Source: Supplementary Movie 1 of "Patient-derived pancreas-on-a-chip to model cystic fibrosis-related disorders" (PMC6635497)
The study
The authors isolate pancreatic ductal epithelial cells and islets from tissue left over after pancreas removal in pancreatitis patients, and culture them together in a microfluidic chip to study how the two cell types interact. The ductal cells are first grown as organoids (hollow spheres of epithelium) in Matrigel.

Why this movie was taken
It is part of the description of how the ductal cells are cultured. Organoids were hand-picked, separated from the Matrigel and collapsed by pipetting, then transferred to a fresh 35-mm dish. They were imaged inside a cell culture incubator (37 °C, 5% CO2) with an IncuCyte Zoom system. Single panel, transmitted-light greyscale, no fluorescent marker. No drug treatment is stated for this movie; the plating medium described in the methods contains growth factors and the ROCK inhibitor Y-27632. One frame every 10 min; the printed clock runs from day 0, 0:00 to day 1, 2:40. Scale bar 300 µm; field 1.70 x 1.27 mm. The frames carry no labels naming individual structures.

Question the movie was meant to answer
What do the organoids and their cells do over about a day after being placed on a fresh dish without Matrigel?

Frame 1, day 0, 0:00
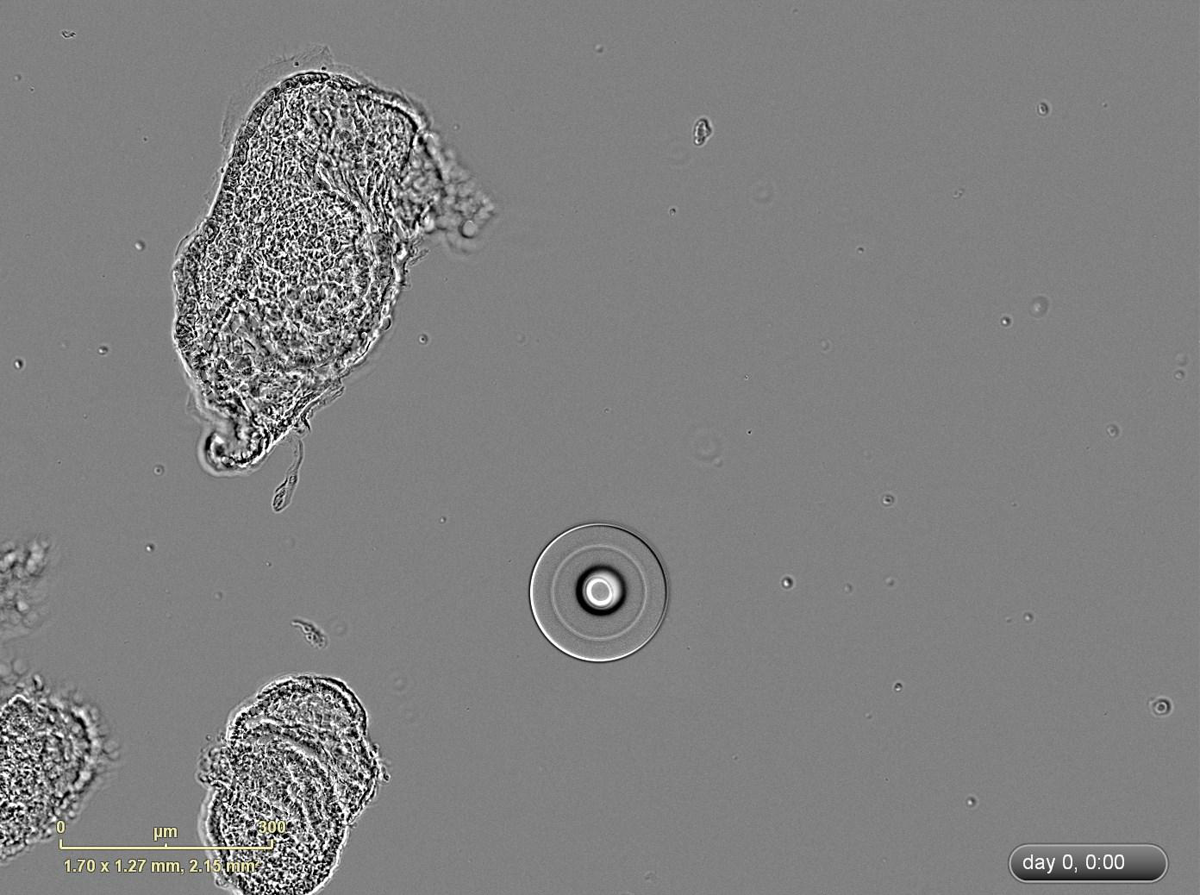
These are human pancreatic ductal cells, the epithelium that lines the ducts and secretes bicarbonate-rich fluid, partly through the CFTR channel. In Matrigel they form hollow, polarized spheres, typically with the apical face toward the lumen and the basal face held by integrins on laminin-rich matrix. Fluid secreted into the lumen keeps such spheres inflated under pressure (PMC10307727). Picking and pipetting have removed the gel and broken that closed shape, so the experiment asks whether the cells can exchange a 3D cyst for a flat sheet: gripping the dish, building actin-driven lamellipodia and migrating outward while still joined. Y-27632, if present as in the plating medium, would lower ROCK-driven contractility. Its effect on outgrowth is harder to predict: in keratinocytes it raised adherence to the dish in one study (PMC10508688) but cost mature focal adhesions and migration in another (PMC6934852).

At clock zero the organoids are collapsed but still cohesive. The largest, nearly 600 µm long, shows a cobbled, densely cellular wall with internal folds and a curled tip, as expected of a deflated epithelial sac, and the one below it is similarly pleated. Rounded, loosely held cells or debris fringe some edges. Most of the dish is bare, but a thin veil along the largest organoid's upper margin may be early lamellae. Near its curled tip hangs a club-shaped cell, or a few cells, joined to the organoid by a thin process, and another elongated cell lies free near the pleated organoid. A single frame cannot show whether either grips the dish. The smooth ringed disc shows no cellular structure and is probably a droplet or bubble, not a cyst.

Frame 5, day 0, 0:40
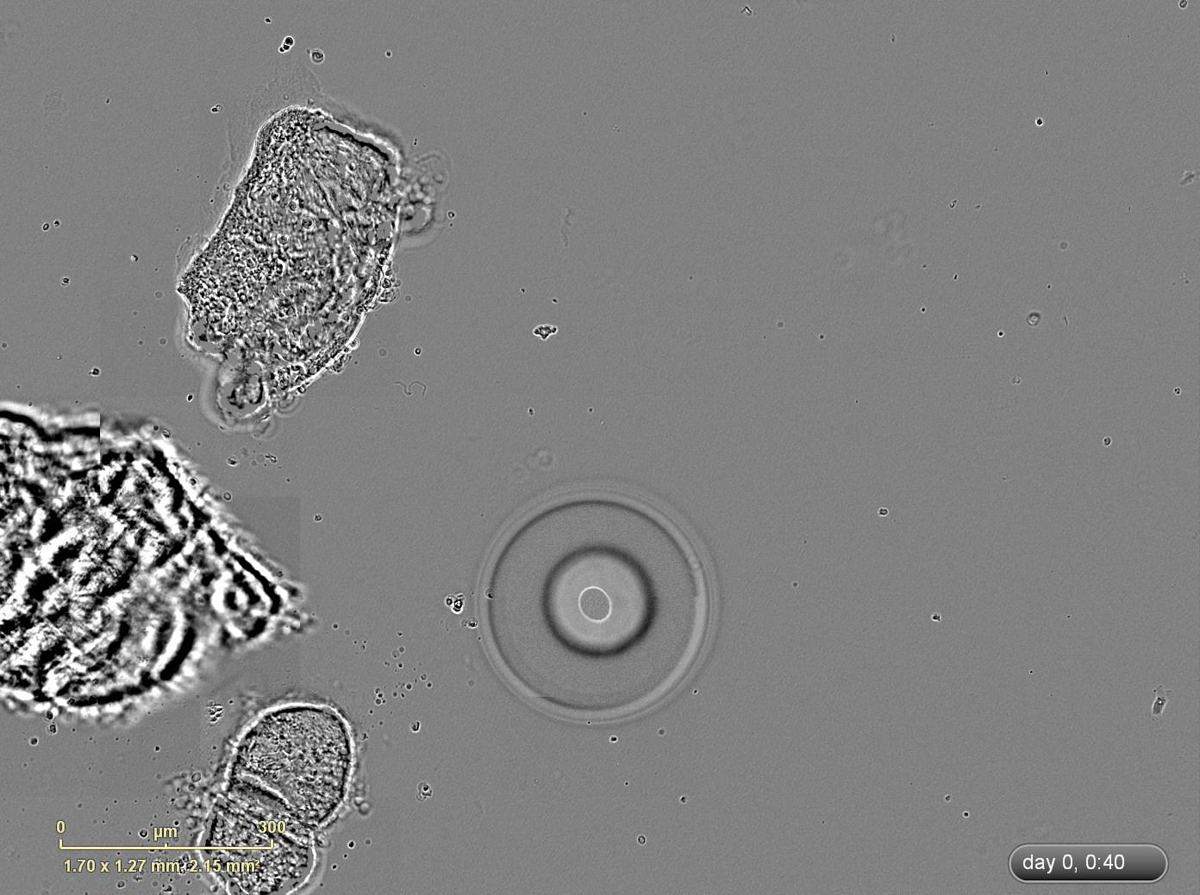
The epithelium is contracting before it spreads. The largest organoid shortens from almost 600 to about 460 µm, mostly in the first 20 minutes, while its curled tip becomes a rounded bulb. The organoid below it also narrows, and its pleats simplify into two smooth lobes separated by a cleft. Cells joined by cadherins and a shared actomyosin cortex would probably pull inward like this once Matrigel no longer resists them; residual contractility could persist even if Y-27632 is present. Further folding or loss of trapped fluid could also shrink the outline.

Grip on the dish is still weak. The thin veil persists beside the largest organoid's upper margin, suggesting early lamellae, but no sheet has advanced. A third organoid has drifted in from the edge of the field, so it is unattached, and its coarse texture is mostly defocus. Of the two elongated cells, the tethered one shortened up against the organoid's tip, and the other apparently rounded into a small cluster and drifted away, so neither had anchored firmly.

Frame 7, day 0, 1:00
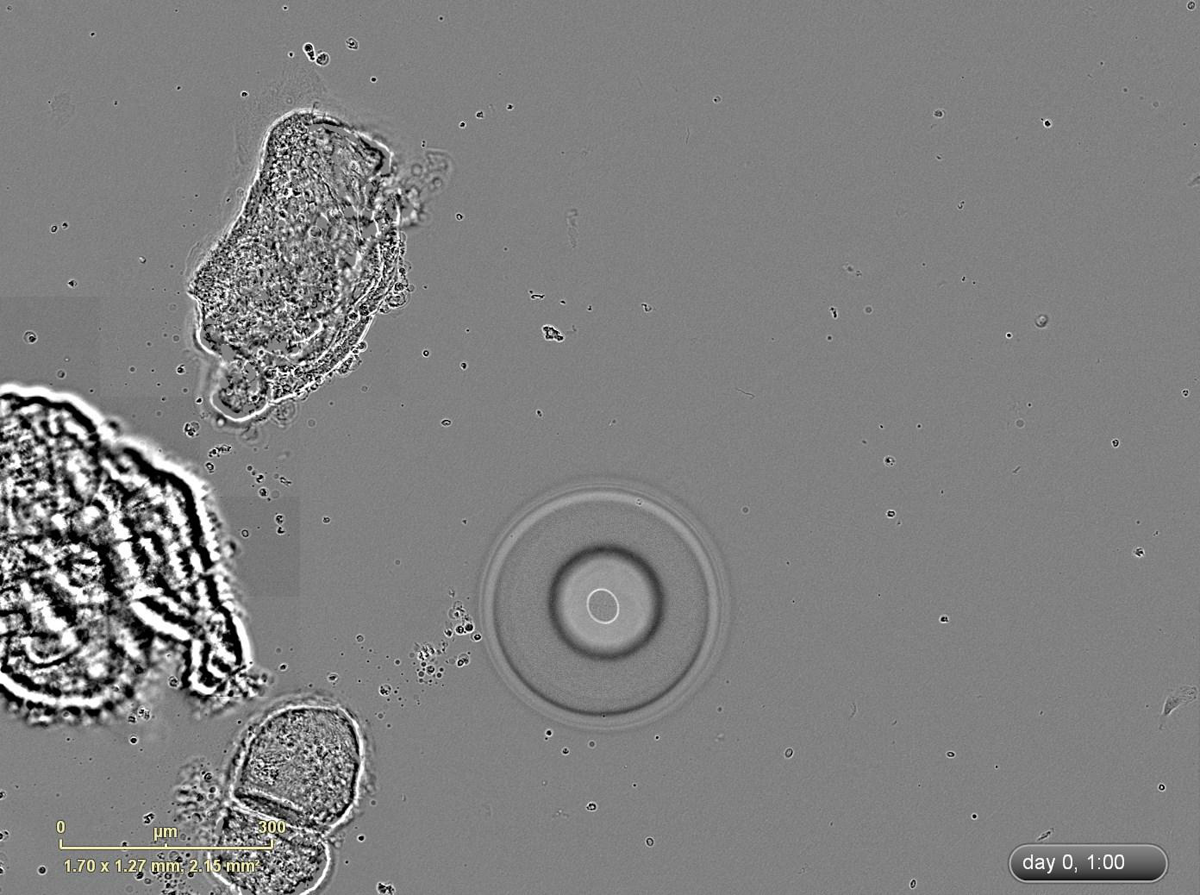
Contraction has largely run its course, and the organoids are pausing between rounding up and spreading. The largest stays near 450 µm after its steep early shortening, and the lobed one keeps its cleft, as if cortical tension and the stiffness of the folded epithelium have come close to balance. Both hold position, but the faint veil beside the largest organoid has not clearly advanced. Integrin contacts are probably still too few to pull cells out of the mass.

The third organoid remains afloat: its densely cellular wall came briefly into focus, then the body shifted and blurred again, now showing a folded flap. That change of outline mixes turning and defocus, so it says little about cell movement.

Far from the organoids, a lone compact cell has become flatter and tapered, probably by gripping the dish and spreading. A single cell has no neighbours holding it back, so it can flatten sooner; whether it is ductal or stromal is unknown.

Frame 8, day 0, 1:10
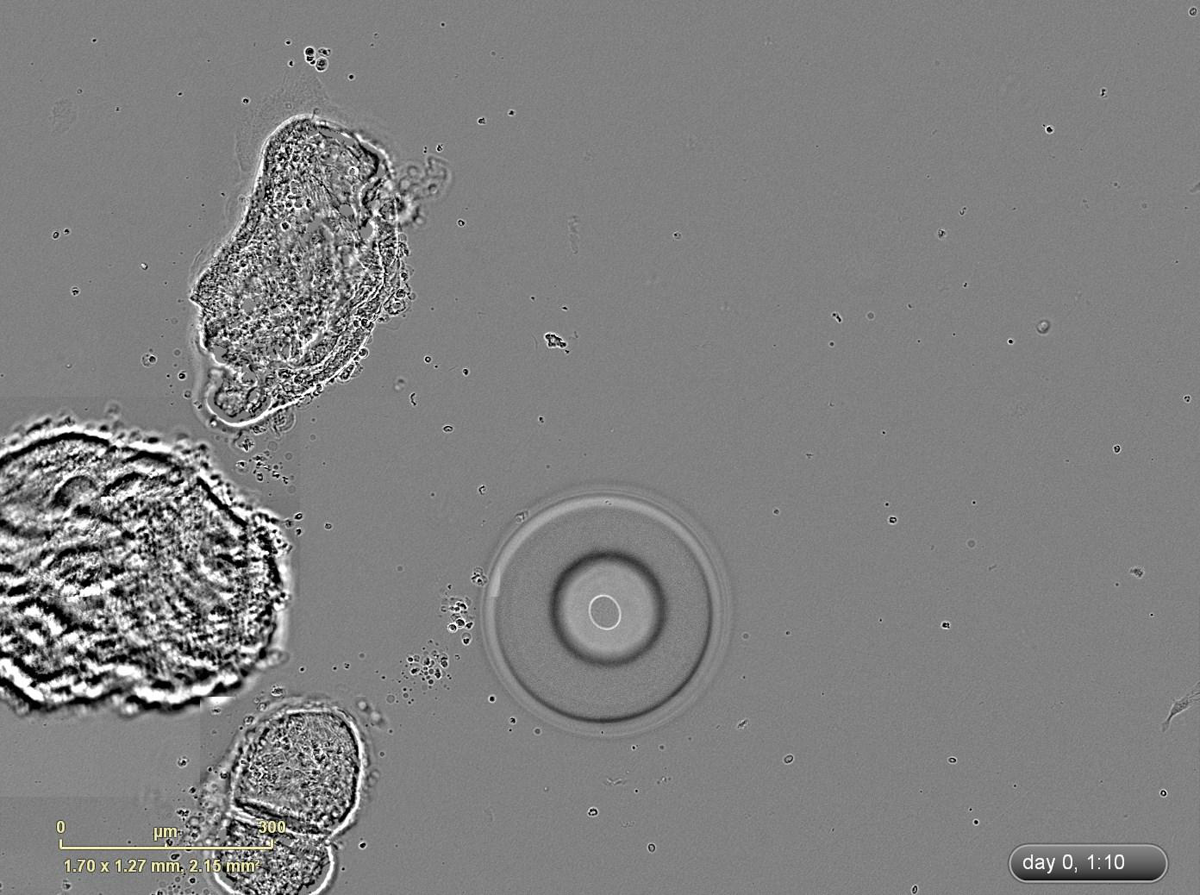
The main organoids stay in the pause described before, with tension and tissue stiffness still roughly balanced. The largest holds its length near 450 µm, though its flank draws in slightly and the bulb at its tip sits closer against the body, so slow local remodelling of the folded epithelium probably continues. The lobed organoid keeps its cleft. The faint veil beside the largest organoid persists without advancing, so there is still no sign of collective outgrowth.

The third organoid is still unanchored. Its flap is no longer visible and it now presents a broad, rounded outline fringed with small cells or debris. A change this large in ten minutes fits tumbling or drifting better than active reshaping, and defocus hides how its cells are arranged.

The isolated cell far from the organoids now looks narrower and more drawn out, consistent with continued attachment and perhaps early front–rear polarization, although it has not clearly migrated.

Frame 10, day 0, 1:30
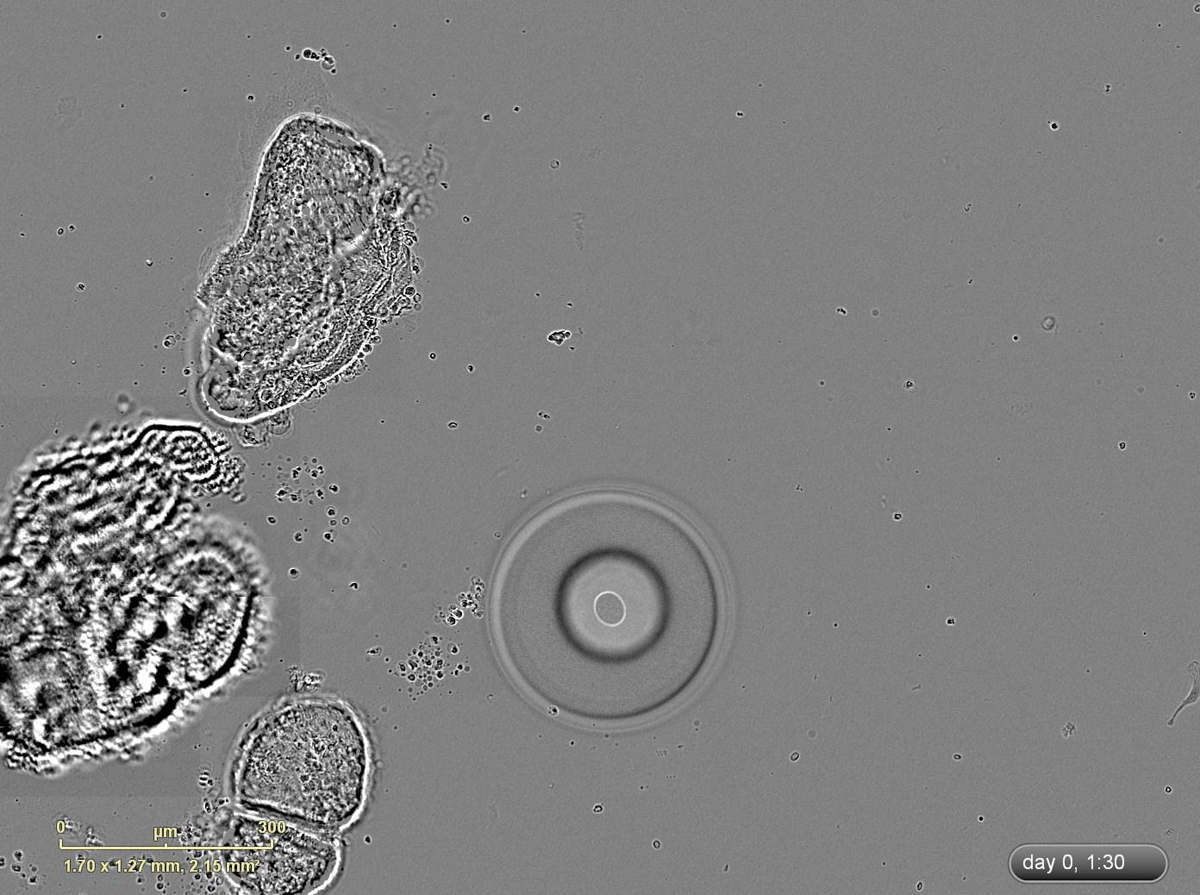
The longer settled organoid has started to open along one side while the rest of it stays rounded. Over these 20 minutes the tight pleats on the flank facing the open dish have spread into a small, thinner-looking patch crossed by fine radiating lines. The lower corner of that patch has moved out by roughly 10 µm, with a faint fringe beyond it. The first integrin contacts are probably holding this edge while the folded wall behind it is drawn open; a slack pleat falling open onto the dish could look similar at this stage. The body stays near 450 µm with its bulb tucked in, and the older veil along its upper margin has not advanced. The lobed organoid keeps its cleft while its upper lobe looks smoother and has lost part of its loose fringe. Weakly held or damaged cells may be dropping away, though fluid movement could also carry them off.

The third organoid is still suspended. It came into focus while debris on the dish blurred, placing it above the surface, then shifted to show two lobes and a small knob near its neighbour's bulb. I should correct "largest" for that neighbour: this floating organoid reached roughly 540 µm.

The isolated cell now has a broader end and a thin tail whose tip holds its place. This strengthens the case for front–rear polarity: the broad end is probably a leading lamella, with the tail still adherent.

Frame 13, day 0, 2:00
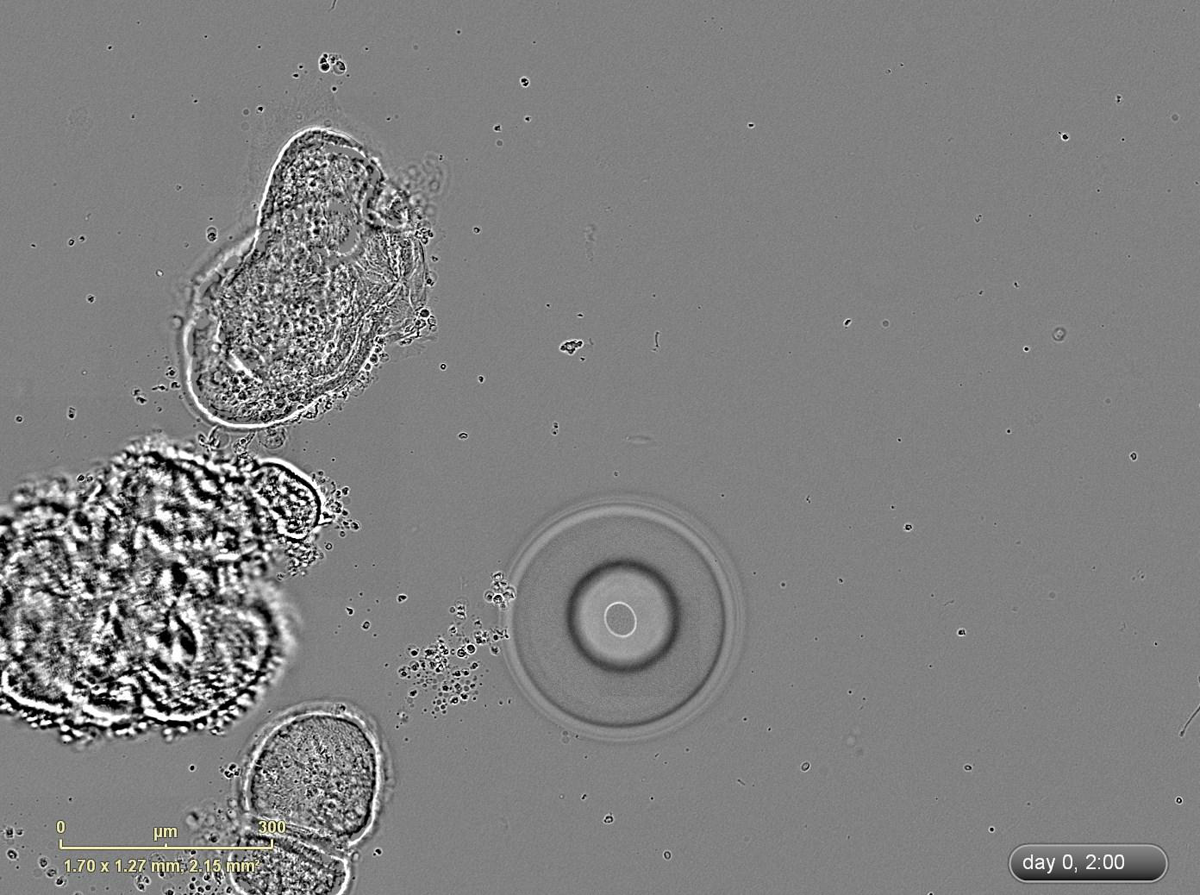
The longer settled organoid is doing two things at once: its thick body is still rounding while the thin patch on the flank facing the open dish keeps opening. The patch has widened mainly because the body draws away from it, while its outer edge creeps out by only about 5 µm and smooths into an arc. Fine lines converge across it, and a thin fringe leads its lower corner. An edge that stays put as the body recoils is probably anchored through integrins, so the cells between are being stretched flat. The bulb has been drawn into a broad, smooth lower end, the opposite flank has pushed outward, leaving a waist below the upper lobe, and a small knob stands out above the thin patch. Cortical tension, refolding of the slack wall or fluid collecting inside could shape these lobes. The older upper veil has not advanced.

The lobed organoid keeps its cleft and size. The third remains afloat, changing its lobed profile within ten minutes as it came into focus above the dish and blurred again.

The isolated cell's tail tip still holds its place among nearby particles, supporting anchorage. Its body lies mostly beyond the field, which has shifted slightly, so migration cannot be judged.

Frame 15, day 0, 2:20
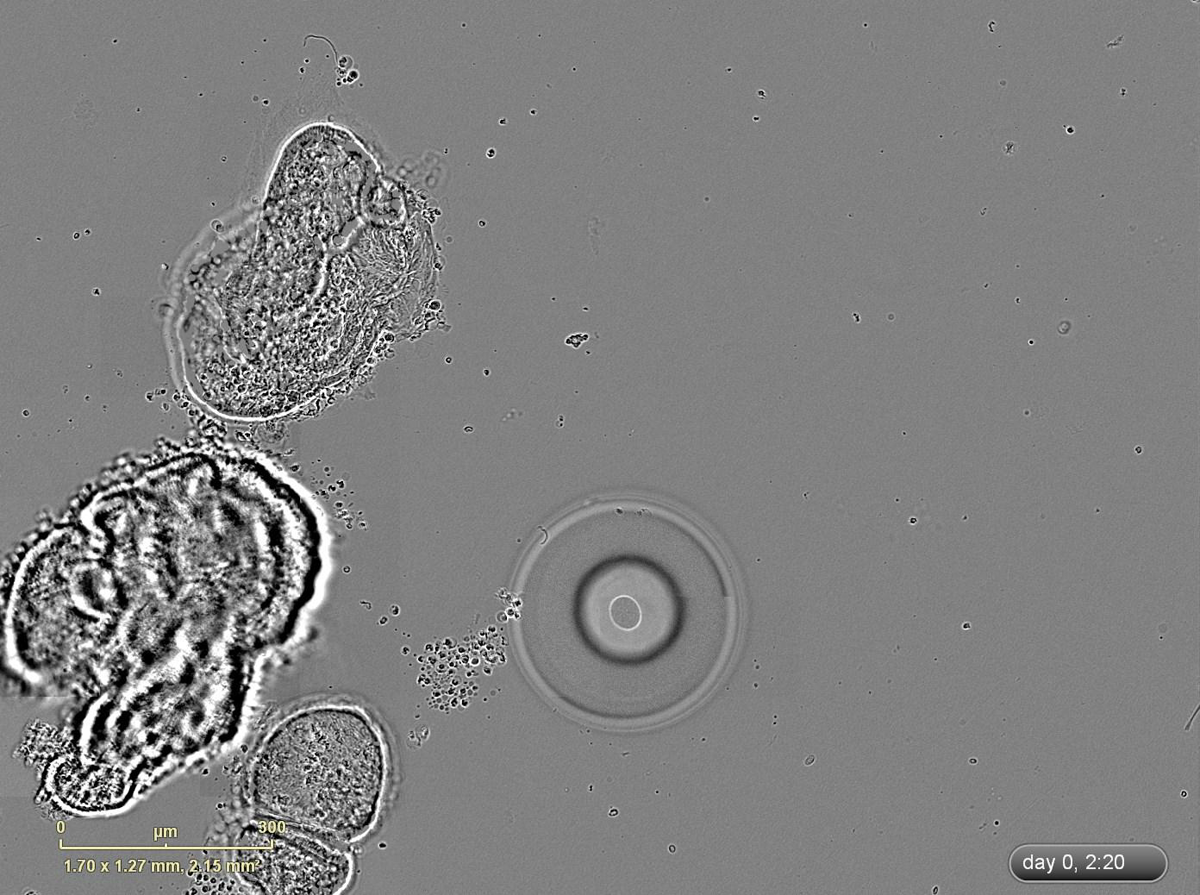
The thin sheet at the side of the longer settled organoid keeps growing while the body behind it refolds. The upper part of its outer edge moves out about 10 µm in 20 minutes, and its fan of fine lines extends below the small knob, as expected if cells are being pulled flat between an adherent margin and the thick body. A crease running inward from the knob now separates the upper lobe from this thin side, and it has lengthened. The opposite flank has bulged outward by roughly 20–30 µm behind a pale, double-edged rim, while overall length has barely changed, so the wall is being redistributed rather than simply contracting. Uneven actomyosin tension could pinch the crease while slack epithelium or trapped fluid is pushed into the flank. The pale, blurred rim looks more like a wall bulging above the dish than a lamella. The upper veil has not clearly advanced.

The lobed organoid keeps its cleft and size, so this remodelling is not synchronized between organoids. The floating one turned again and now presents a narrow, knob-tipped lobe toward it; they lie close, but defocus gives no evidence of adhesion.

The isolated cell's tail tip still holds its place on the dish.

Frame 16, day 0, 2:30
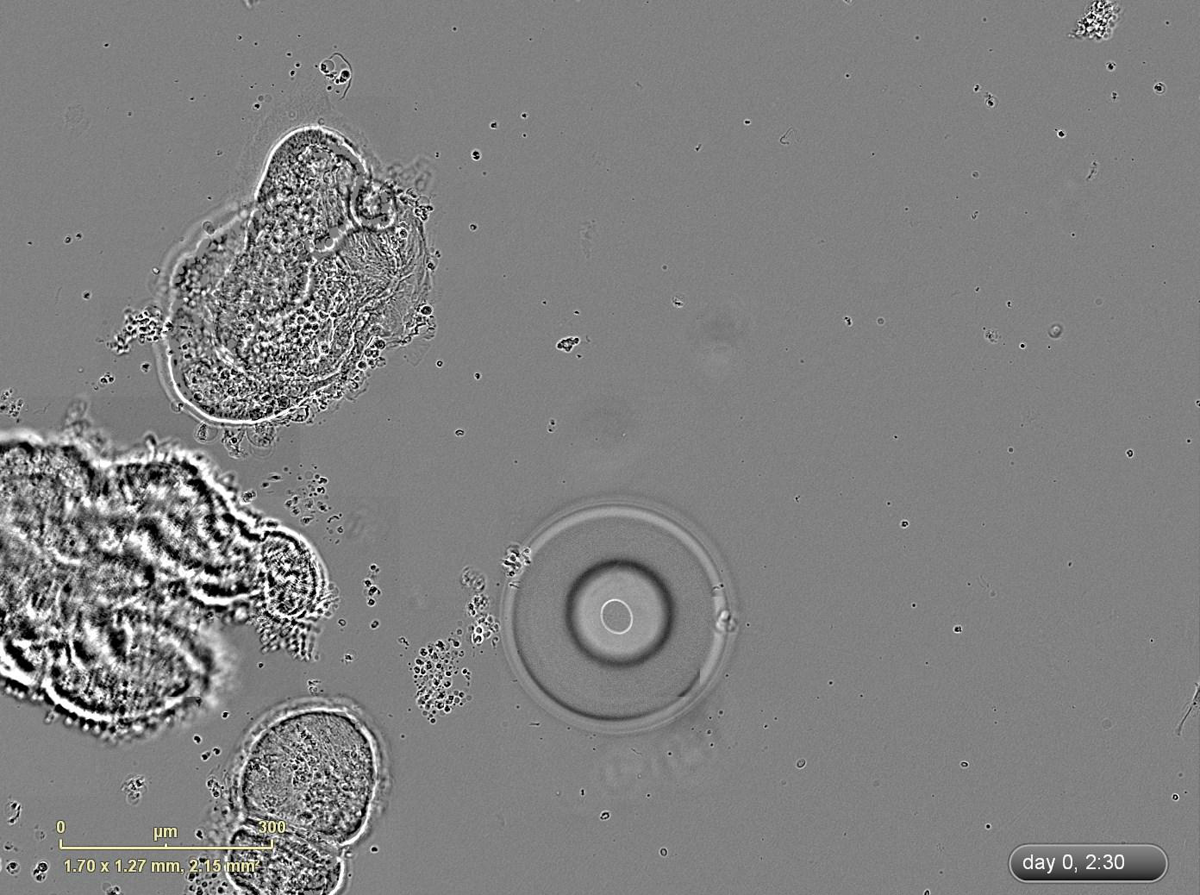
The floating organoid is still unanchored, and it has now swung clear of both settled neighbours without leaving visible bridges. Its knob, recognizable by the tuft of loose cells or debris beside it, pointed down past the lobed organoid and now points toward the open dish. Because the knob keeps its general form, the epithelium has mostly turned as a body, carried by fluid movement, rather than reshaped itself. Close contact alone has evidently not built junctions firm enough to hold two organoids together.

The longer settled organoid continues to refold and to spread locally. The crease beside its small knob now curves around it, making the knob rounder and more distinct, as uneven cortical tension or a tightening fold could do. The thin sheet below the knob edges out by a few micrometres more, and a thin lamella-like flap shows beyond its lower corner, so adhesion there is probably still extending. The opposite flank moves only a few micrometres, and its pale rim stays out of focus, as a wall raised above the dish would. The upper veil is unchanged.

The lobed organoid and the isolated cell's anchored tail show no clear change.

